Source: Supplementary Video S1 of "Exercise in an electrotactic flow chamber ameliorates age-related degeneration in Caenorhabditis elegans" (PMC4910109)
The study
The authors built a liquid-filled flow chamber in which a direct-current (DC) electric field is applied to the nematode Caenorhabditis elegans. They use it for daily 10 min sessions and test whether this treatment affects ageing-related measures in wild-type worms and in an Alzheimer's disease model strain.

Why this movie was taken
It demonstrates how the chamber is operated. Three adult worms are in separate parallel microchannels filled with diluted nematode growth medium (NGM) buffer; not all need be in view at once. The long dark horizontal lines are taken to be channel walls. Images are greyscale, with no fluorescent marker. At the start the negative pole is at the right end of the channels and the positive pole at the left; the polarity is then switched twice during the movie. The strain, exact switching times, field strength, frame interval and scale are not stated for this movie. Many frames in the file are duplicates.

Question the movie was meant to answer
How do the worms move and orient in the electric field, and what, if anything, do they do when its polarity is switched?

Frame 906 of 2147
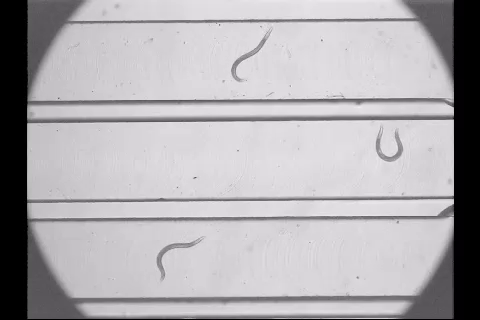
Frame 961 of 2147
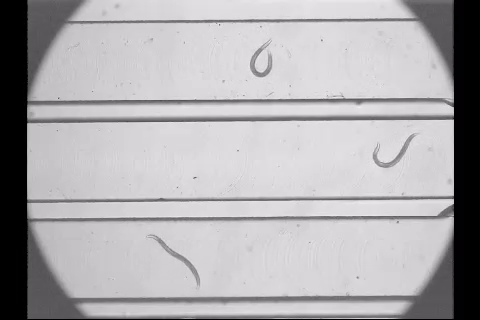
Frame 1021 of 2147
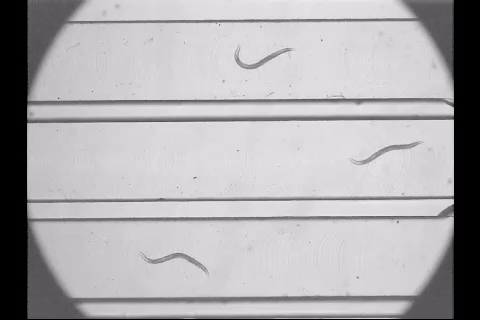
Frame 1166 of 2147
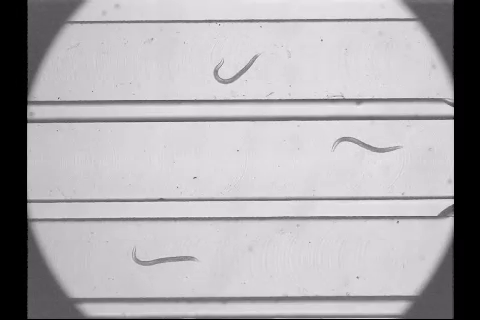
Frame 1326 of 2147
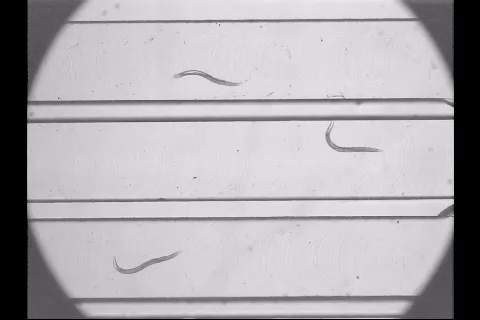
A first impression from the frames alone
Each inferred polarity switch evokes a shared, multi-stroke bout of backward bending in freely swimming worms. Near frames 800 and 1620 all three worms stop forward swimming within about one stroke. At both events all three send bends from tail to head, then bring the head round and only later advance. At the second event backward bending lasts about 80 frames in the middle worm and about 110 in the lowest, so it is several strokes and not one steering bend. Electrotaxis is usually described as steering toward the cathode, and the background does not predict a reversal program. The order resembles the touch escape, where reversals can end in omega turns [PMC3614513]. A sudden field flip may recruit the backward motor circuit; that shared circuit is an inference.

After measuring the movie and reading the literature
Worms swim backward when an electric field flips
At the two moments when the electric field appears to flip, all three swimming worms send body waves from tail to head while turning round and then swim toward the other end; published work on crawling worms already describes reversals and omega turns after such a flip.

What cannot be tested comes first: the movie carries no voltage trace, sham switch or field-off record, so the link to polarity switching rests on timing, and nothing here tests a neural circuit.

The question was whether swimming worms simply steer round when the field flips or first run their body wave in reverse. They run it in reverse in 6 of 6 worm-events, three worms at two events. In curvature kymographs forward swimming is a regular head-to-tail stripe pattern with a 30-40 frame beat; near frames 800 and 1620 the stripes collapse and slope the other way. A direction index was negative in 0 of 1,111 worm-samples outside the two windows, and four averaging windows gave the same answer. The windows were picked after looking. The main backward spans last 52-148 frames and reach at least 1.5 cycles in 5 of 6; the middle and lowest worms' 88 and 112 frames at the second event match the first reader. Sampling, drift and head-tail swaps do not explain it.

Several measurements cut against the tidy sequence. At the first event the middle worm has already turned before measurable backing, with only about 0.6 cycle of it. The lowest worm holds nearly still for about 85 frames first. Net axial travel is at most about a quarter of a body length and is positive in one of six, so this is backward bending while turning, not retreat. Wall contact alone is not enough: the lowest worm's head was at the wall in 23 earlier episodes without a backward wave.

The best explanation is the worm's ordinary reversal and omega-turn reorientation, triggered by the field switch. The stated two switches and the later change of swimming direction support this. Direct action of current, or a brief loss of field, is not excluded.

The source paper reports an immediate reversal of direction, and Fig. 1a and Supplementary Fig. 3 show settled stills; the transition is not described in the passages read. The nearest paper opened, PMC3033881, already describes crawling worms stopping and making omega reversals on field reversal, and PMC4801214 says field reversal normally causes a reversal and redirection. The 2007 study could not be opened. What remains is wave-resolved evidence in three swimmers, with variable order: real, but a new case of a known behaviour.

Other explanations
1) Direct action of current on muscle or motor neurons, or a brief field loss during switching, rather than a sensory-evoked reversal. For: shared onset; the lowest worm holds still; published Movie S3 legend ties the stop to a sudden decrease of field. Against: coordinated waves of at least 1.5 cycles in 5 of 6 and variable latency and order. Not excluded; about 0.15 as the main cause.
2) Wall contact or spontaneous reversal. Against: 0 of 1,111 backward samples outside the windows; the lowest worm's head was at the upper wall in 58 kept frames (23 episodes) before frame 780 with index at least 0.62. About 0.03.
3) Head-tail swap or sampling artefact. Against: lighter anterior end in 95-100% of samples in every span, coils followed by eye, small phase steps. About 0.02.
4) One steering bend only. Against in 5 of 6. Middle worm at event 1 shows one clear tail-to-head bend after its coil and could be read this way.

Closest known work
Nearest: PMC3033881 (opened at passages): crawling worms on gel; on sudden field reversal they stop, make omega reversals and move the other way (Movie S3). Same trigger and sequence; different gait, and no wave-direction measurement in the passages read.
PMC4801214 (opened at passages): field reversal 'normally results in a reversal and redirection'; ASH-ablated worms delayed in reorienting after their reversal. Same response on gel, qualitative remark.
PMC7465510 (opened at passages): swimming worms in channels turn after field reversal (turning time 3.5 s in N2); backward waves not described in the passages read.
PMC7862228 (opened at passages): polarity reversal used to induce turning.
PMC3614513 (opened at passages): touch escape, long reversals ending in omega turns; other trigger.
PMC6672606 (2007 electrosensory study): not in the open collection, unchecked; it may already contain this.
Left as new: wave direction resolved in swimmers, with variable order, in three worms.

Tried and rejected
Aliasing, stage drift, brightness steps and duplicate frames as causes. Head-tail swap. Dependence on the averaging window. Wall contact. A stereotyped order: contradicted by the middle and lowest worms at event 1. Retreat: axial displacement is near zero and positive in one of six. Axial centroid speed as a marker: it also dips outside the events without backward waves. A first segmentation run returned nothing and was rewritten.

